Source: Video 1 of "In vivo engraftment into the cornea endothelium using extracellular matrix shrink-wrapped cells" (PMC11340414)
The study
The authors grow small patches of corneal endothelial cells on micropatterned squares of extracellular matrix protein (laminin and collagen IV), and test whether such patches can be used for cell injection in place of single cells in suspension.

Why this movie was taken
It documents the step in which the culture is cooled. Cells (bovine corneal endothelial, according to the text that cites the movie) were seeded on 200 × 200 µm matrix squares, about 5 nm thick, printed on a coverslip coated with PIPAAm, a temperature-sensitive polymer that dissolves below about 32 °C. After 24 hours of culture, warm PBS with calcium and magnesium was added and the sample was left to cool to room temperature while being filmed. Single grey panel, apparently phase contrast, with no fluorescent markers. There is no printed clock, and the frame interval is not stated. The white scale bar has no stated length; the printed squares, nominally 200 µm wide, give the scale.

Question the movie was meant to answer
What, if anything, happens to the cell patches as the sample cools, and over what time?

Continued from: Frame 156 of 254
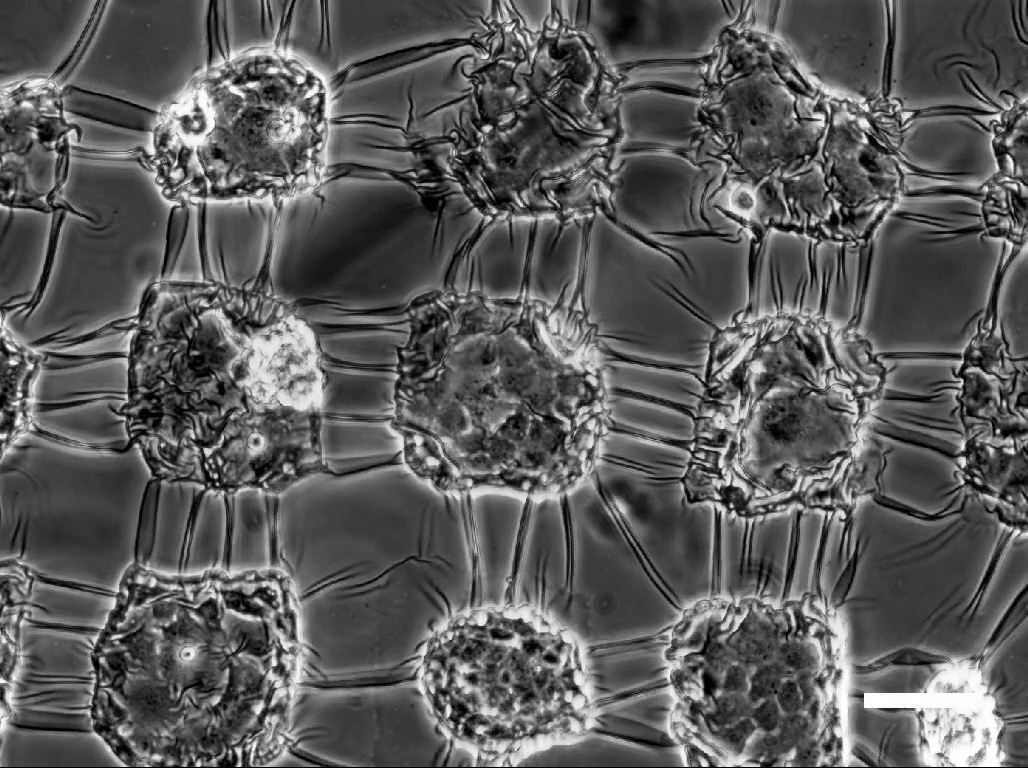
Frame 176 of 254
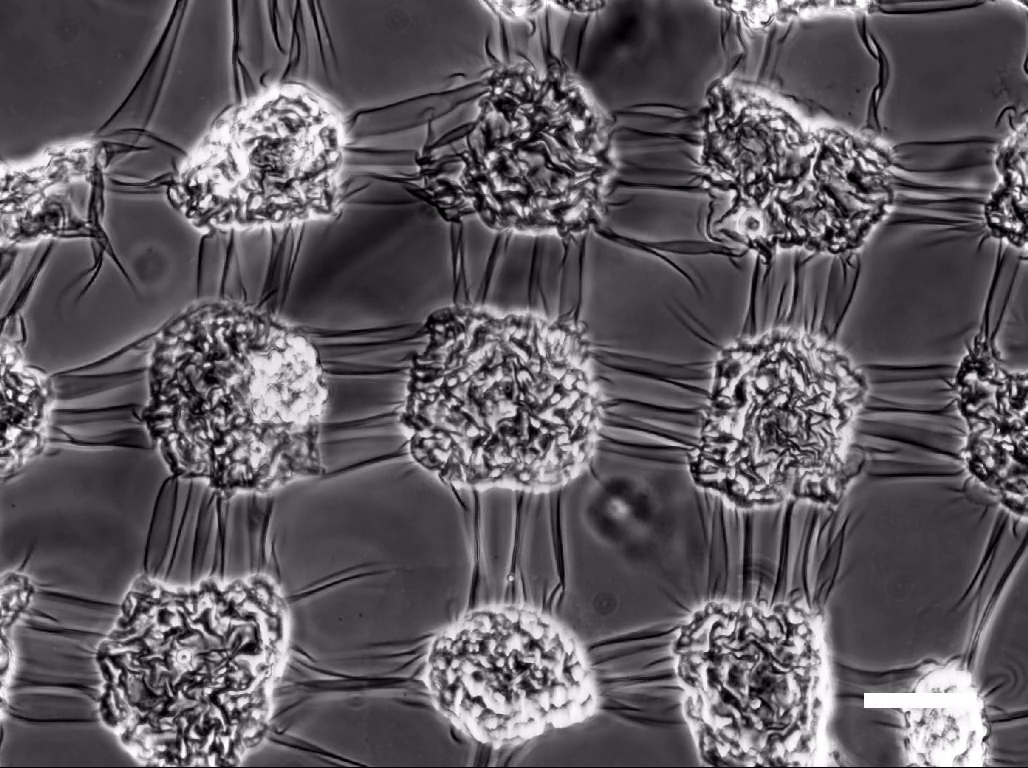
The release has now reached the middle of the patches, and the network they form is starting to come free. The remaining flat cores shrink from their rims; the central patch and its right-hand neighbour lose theirs by about frame 173, and the scalloped patch loses its polygonal cell area at about the same time. The sheets crumple more than they narrow, so actomyosin tension is probably buckling and thickening them as the matrix loses its base. Cells stay together, consistent with intact junctions and a shared matrix, but the crumpling hides individual borders.

Movement of whole patches follows late. Between about frames 169 and 176, upper-left patches shift inward and patches from beyond the top edge enter view, while folds still link neighbours. Tension along these folds probably helps pull them, though convection could contribute. The folds outlasting local release favours an adsorbed or cell-secreted protein film over PIPAAm alone. Release remains uneven: the middle-left patch rounds elsewhere but keeps one squared lower corner, probably still held.

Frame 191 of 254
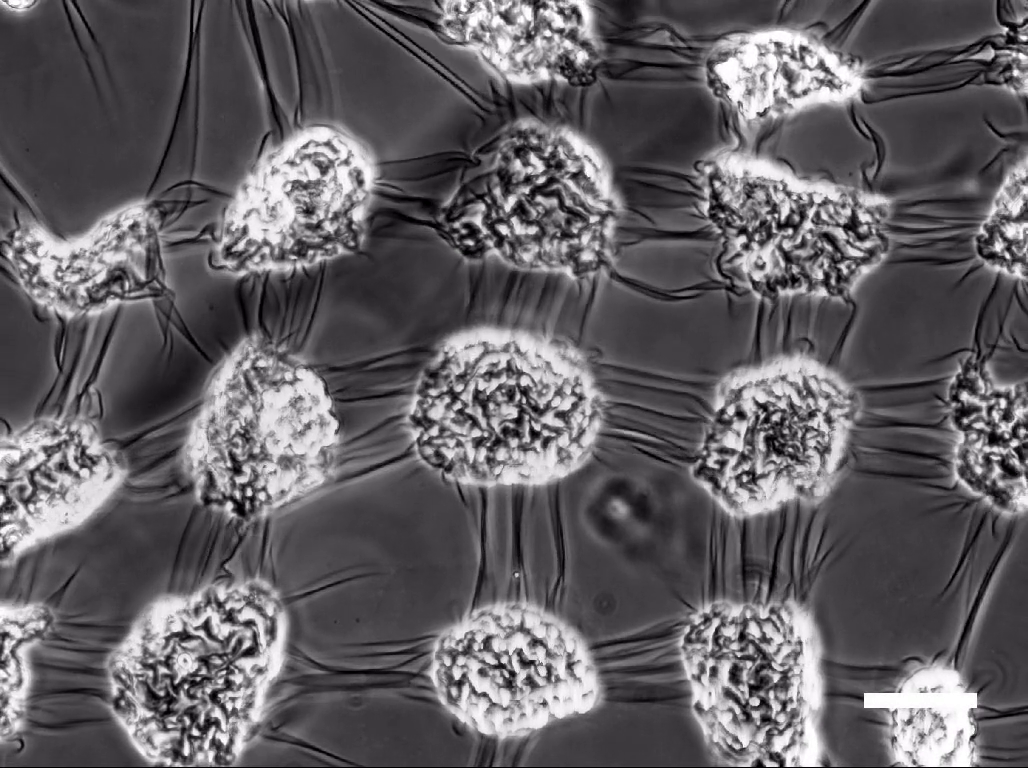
The released network is now retracting as a linked sheet, with its upper-left side drawing down and inward toward the lower row, which barely moves. That gradient rules out a simple stage shift. Movement is slow at first and quickens after about frame 181: the patch at the left edge of the middle row travels furthest, and more of the patches above slide into view. Neighbours keep roughly their order and their connecting folds, so the film probably transmits tension from contracting patches while recoiling from a freed region beyond the frame. Convection could help, but would not readily explain the nearly stationary lower row.

The cells keep compacting as they travel. The central patch shortens and rounds, while the left margins of the middle-left and lower-left patches draw inward, brightening as they probably thicken or curl upward. The middle-left patch's squared corner rounds off by about frame 189–191, supporting the idea that it was a late anchor. No patch visibly breaks apart, so cell junctions and matrix still hold each together.

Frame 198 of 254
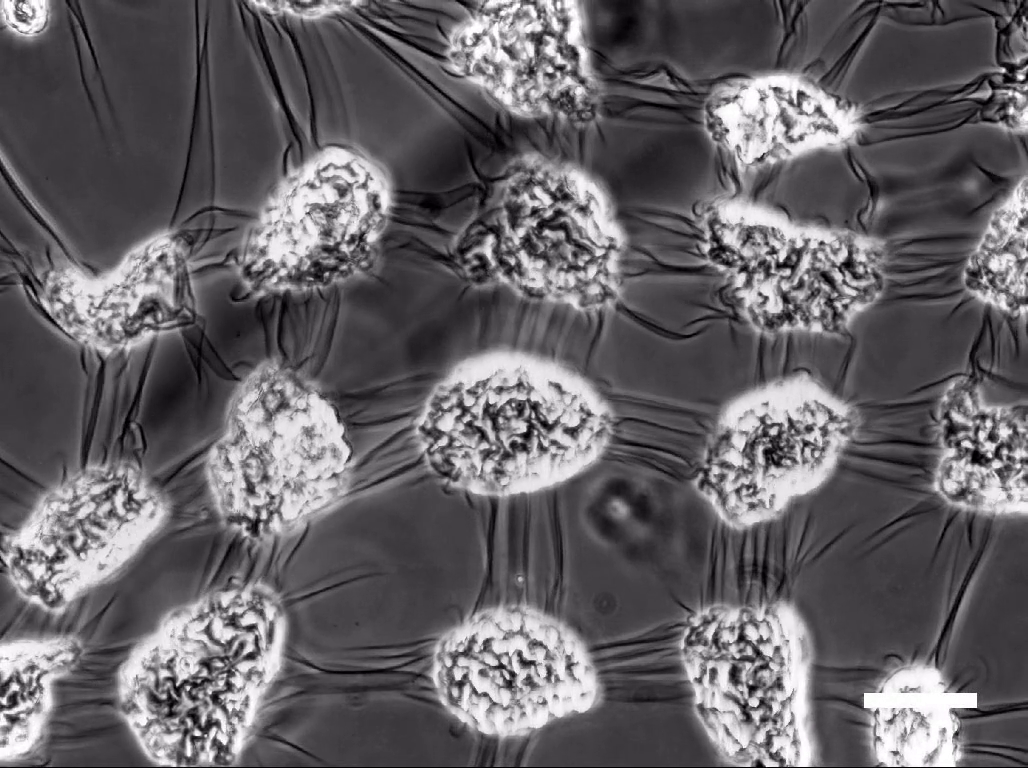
The retraction now draws in the whole visible network, converging on the lower-row mound. Patches above move steadily downward, upper-row ones roughly twice as far as most middle-row ones, while the left-edge patches move inward and those at the right edge move slightly the other way. The mound hardly shifts. A uniform current would not produce this convergence, so shrinkage of a linked sheet explains it better. The mound may be a residual anchor or simply where opposing pulls balance.

The patches also change shape anisotropically. The central patch shortens from top to bottom but widens slightly toward its side neighbours, becoming lens-shaped with points where the lateral folds attach. Its right neighbour also flattens. Lateral folds probably keep pulling while the shortening vertical links let the upper and lower margins contract, and the bright rims there suggest thickening or curling. No patch visibly splits or loses its connections, so cells and film still hold together; the sheet is not yet separating into individual patches.

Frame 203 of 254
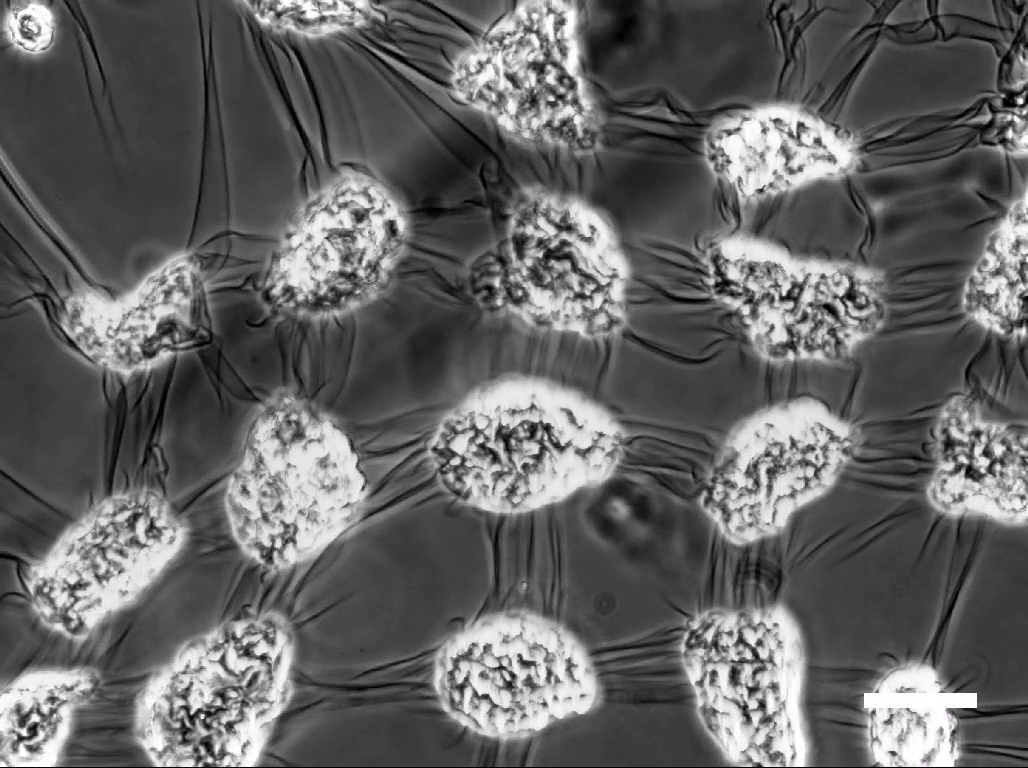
The released network is still retracting, in a brief burst around frames 199 to 200 and then more evenly, and the pull now reaches the lower left, where patches slide downward and inward past the level of the mound. The burst reaches upper and middle rows together, which could be a slip as a hidden attachment gives way, although an uneven frame interval could add to it. The mound and its scalloped neighbour hardly move. That corrects the idea of convergence on the mound: the two are more likely residual anchors around which the freer left side swings, with a pulling or balancing region probably below the field. Flow could assist, but alone it would not spare these two patches unless they were still held.

The middle row now travels nearly as far as the upper row, so the central patch closes on the mound and the folds between them shorten. Many patches are carried along with little change of shape, so film tension probably drives most of this motion. Local compaction continues: the upper-middle patch narrows as its left margin bunches into a small lobe at the folds, and the central patch's right-hand neighbour curves into a crescent. No connection visibly breaks.

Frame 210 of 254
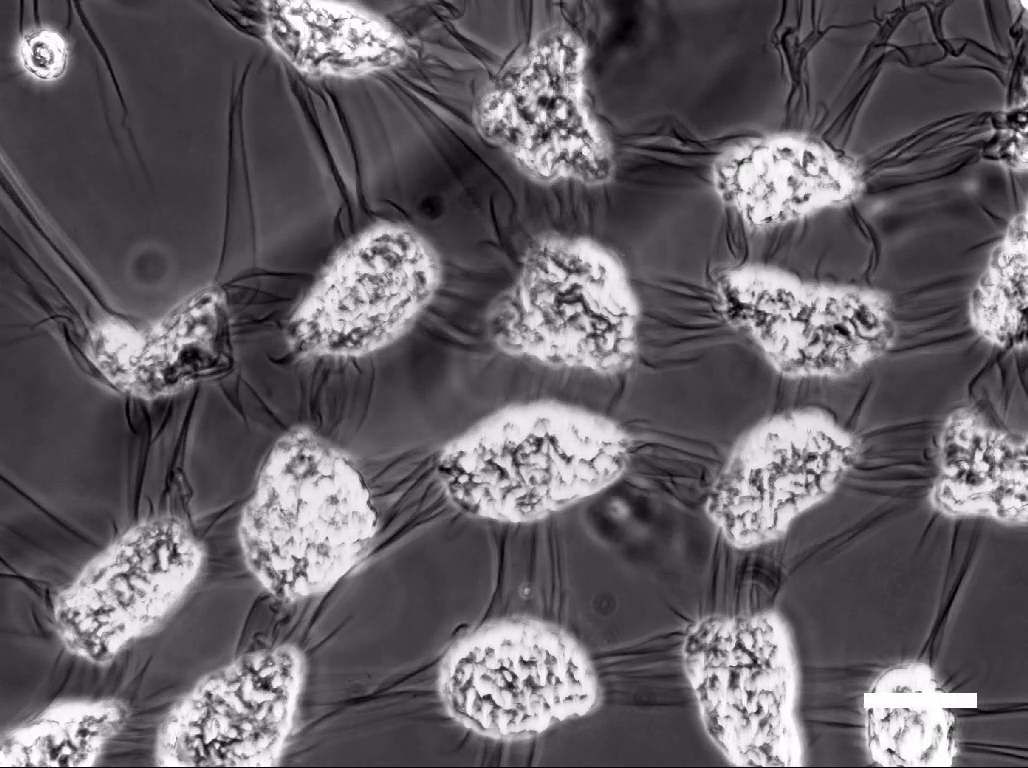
The released network keeps retracting downward and slightly inward, on a gradient set by what is still held. Upper-left patches travel furthest, middle-row patches less, and the mound and its scalloped neighbour barely move, supporting their role as residual anchors. Motion slows toward frame 209, then becomes about three to four times faster in the last frame, with a stronger sideways component in the upper-middle and upper-right patches and no visible break. That could be a slip as a hidden attachment gives way or the start of a new pull or flow; one frame cannot exclude an uneven frame interval.

As the rows close up, several folds between them bow into loops, such as those below the upper-left patch. Slack folds carry little tension, so my earlier view that film tension drives most of the motion needs qualifying: these links are not pulling here, and shrinkage of film elsewhere, pushing from above or gentle flow may contribute.

The cells also compact further. The upper-left patch narrows, the upper-middle patch draws in its side lobe, and the central patch flattens again, probably through continued actomyosin contraction. Each remains one cohesive body.

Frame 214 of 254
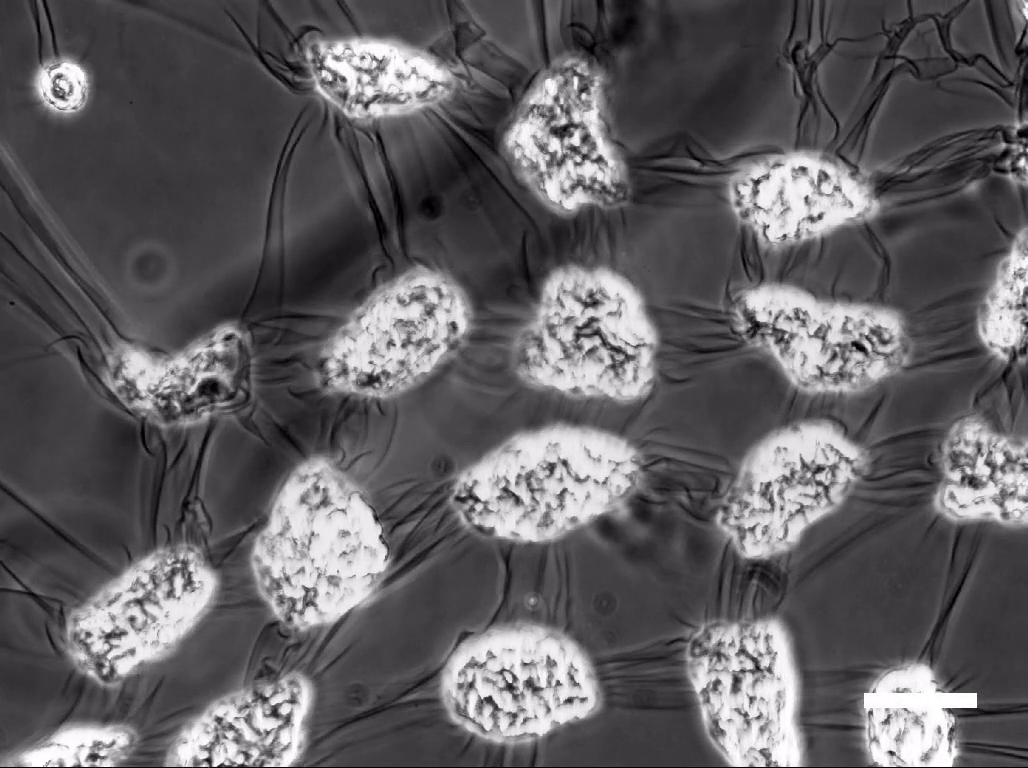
The network is retracting toward the patches still held at the lower right in a sustained surge, with its motion swung from mainly downward to diagonal. The speed gained at frame 210 is still high one frame later and then declines, roughly halving for the upper-left patch by frame 214. A single uneven frame interval would not give that decay, so an attachment probably gave way and the network is relaxing, or a pulse of flow is dying down. The upper-left patch travels furthest, about three-quarters as far sideways as down, while the mound, its scalloped neighbour and the lower-right corner patch barely move. Patches at the right edge no longer move inward against the rest, which now favours a one-sided pull or push over symmetric shrinkage.

Tension in the film is uneven. Folds at the far left stay straight beside a bent patch, probably still loaded, while a long fold below the upper-left patch bows further. The small round body at the upper left travels too, trailing strands, so it is probably tethered to the film.

The upper-middle patch and the one below it narrow slightly and smooth their left margins, consistent with continued contraction, and neither splits.

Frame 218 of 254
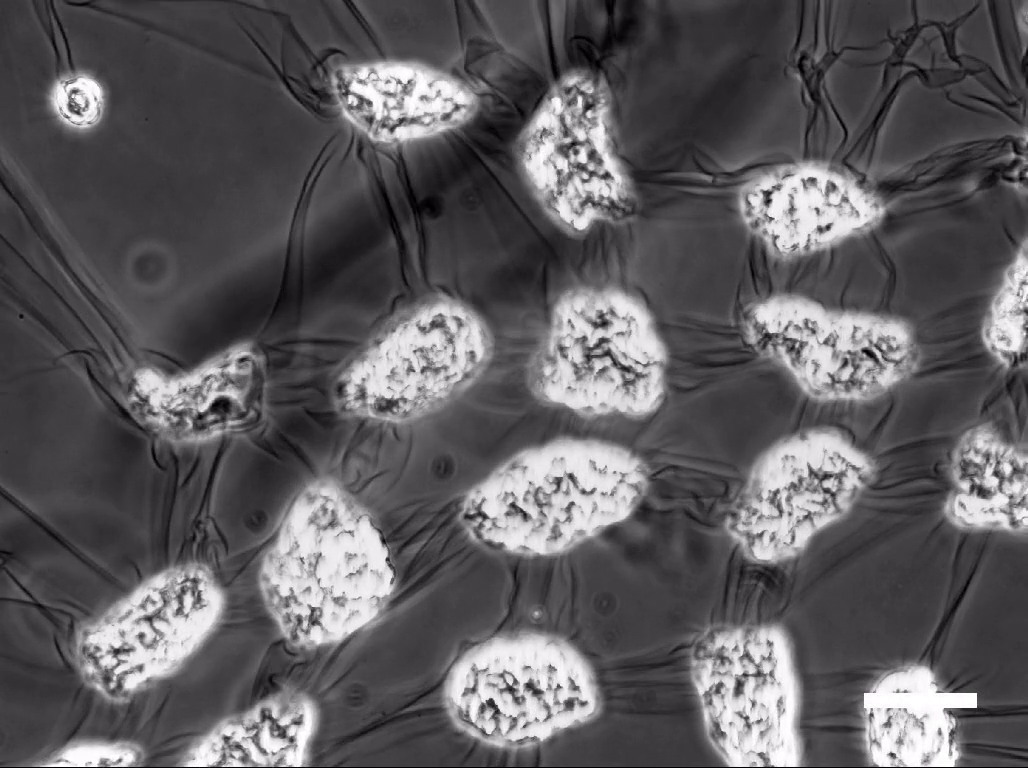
The retraction continues smoothly toward the lower right, and the network is being compressed along that diagonal. The upper-left patch again moves furthest, while the lower-right corner patch barely moves. Patches along the upper left move strongly inward, whereas those at lower left go mostly downward. A sheet pivoting around fixed anchors would not produce that combination, so my earlier description of the left side swinging needs correcting.

The mound now creeps downward too, and its scalloped neighbour shifts slightly, so their hold is probably soft or slipping rather than rigid. Film recoil, push from released regions and gentle flow all remain possible drivers.

Folds carry load unevenly: the long loop below the upper-left patch stays bowed, while the paired folds beside it remain nearly straight. The upper-middle patch's lower margin sharpens into a point beside a deeper notch, and the patch below narrows slightly, probably from continued contraction combined with pull from attached folds. Neither visibly splits, so the cells still cohere.

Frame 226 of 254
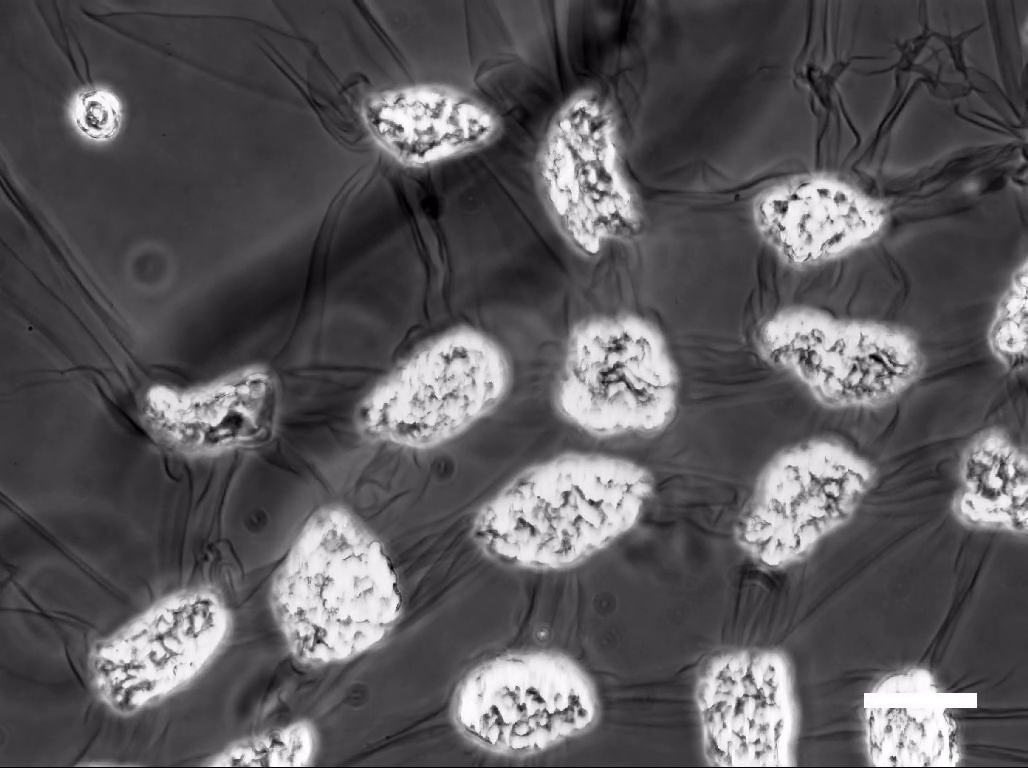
The network is still being drawn toward the lower right, but more slowly late in the interval, while the lower row is now giving way more clearly. The mound creeps down again, and the upper margin of its scalloped neighbour drops further than the patch above it, fastest around frames 223 to 224. The links above both patches therefore lengthen, so compression along the diagonal is not uniform, and push from above alone cannot explain this part. The lower row is probably slipping from residual adhesion under pull from beyond the field, although the scalloped patch may instead be shortening, since its lower end is out of view. The lower-right corner patch still hardly moves and may remain held.

The links themselves are fading across the field while still continuous, which may mean that the film between the patches is thinning or swelling as it hydrates further, though slackening or a change of height could also lower their contrast.

Cells also keep compacting. The upper-middle patch narrows into a crescent as its lower-right lobe draws in, and the patch below shrinks in both width and height. This fits continued actomyosin contraction, although tilting could contribute to the narrowing. Neither fragments, so junctions and matrix still hold.

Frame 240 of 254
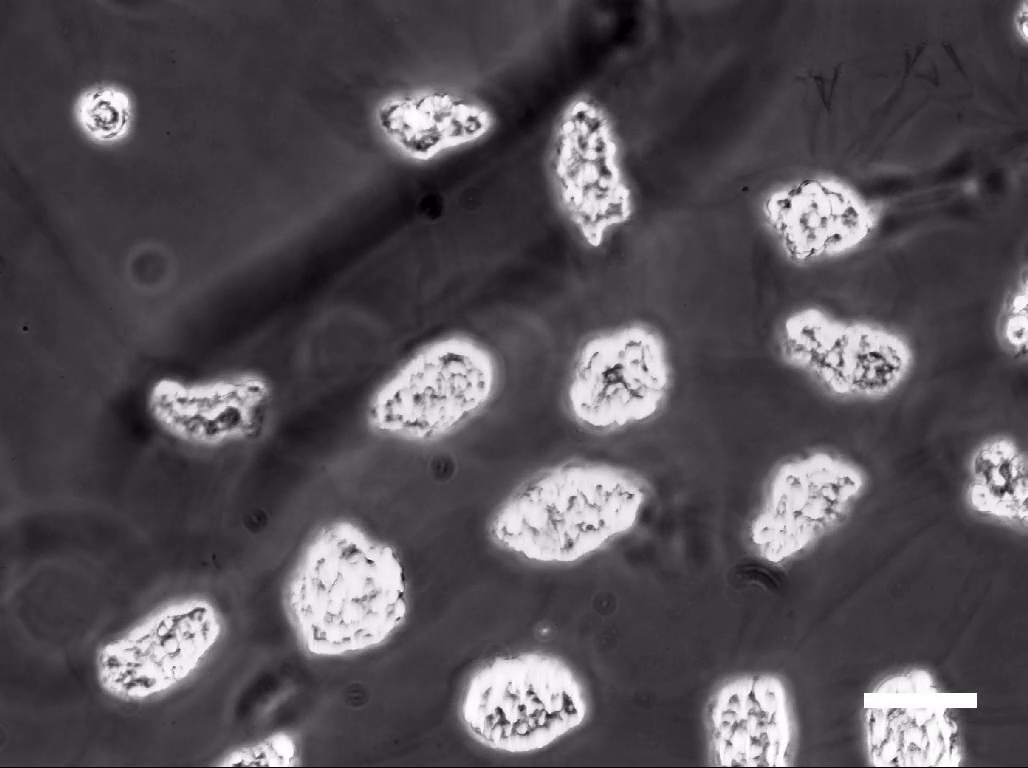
The film linking the patches is dissolving, so the network is becoming a set of separate islands. Folds fade along their length instead of snapping. Most central links are nearly gone by about frame 238 and most upper ones by frame 240, leaving fragments at upper right. Defocus alone is unlikely, because the patches stay sharp. Gradual fading fits PIPAAm hydrating and dispersing, so my earlier preference for a protein film now looks wrong: the folds were probably mainly swollen polymer.

The collective retraction has almost stopped, and the patches do not spring apart as their links vanish. The film was therefore probably carrying little stored tension by now.

The cells still compact. Most patches shrink inward around nearly fixed centres, and the pointed top of the large lower-left patch rounds off, as expected when a fold stops pulling and actomyosin contraction continues. Lobed margins on several patches suggest individual cells rounding up. Every patch holds together, probably through junctions and retained matrix. Without drift, complete detachment from the glass is not proven.

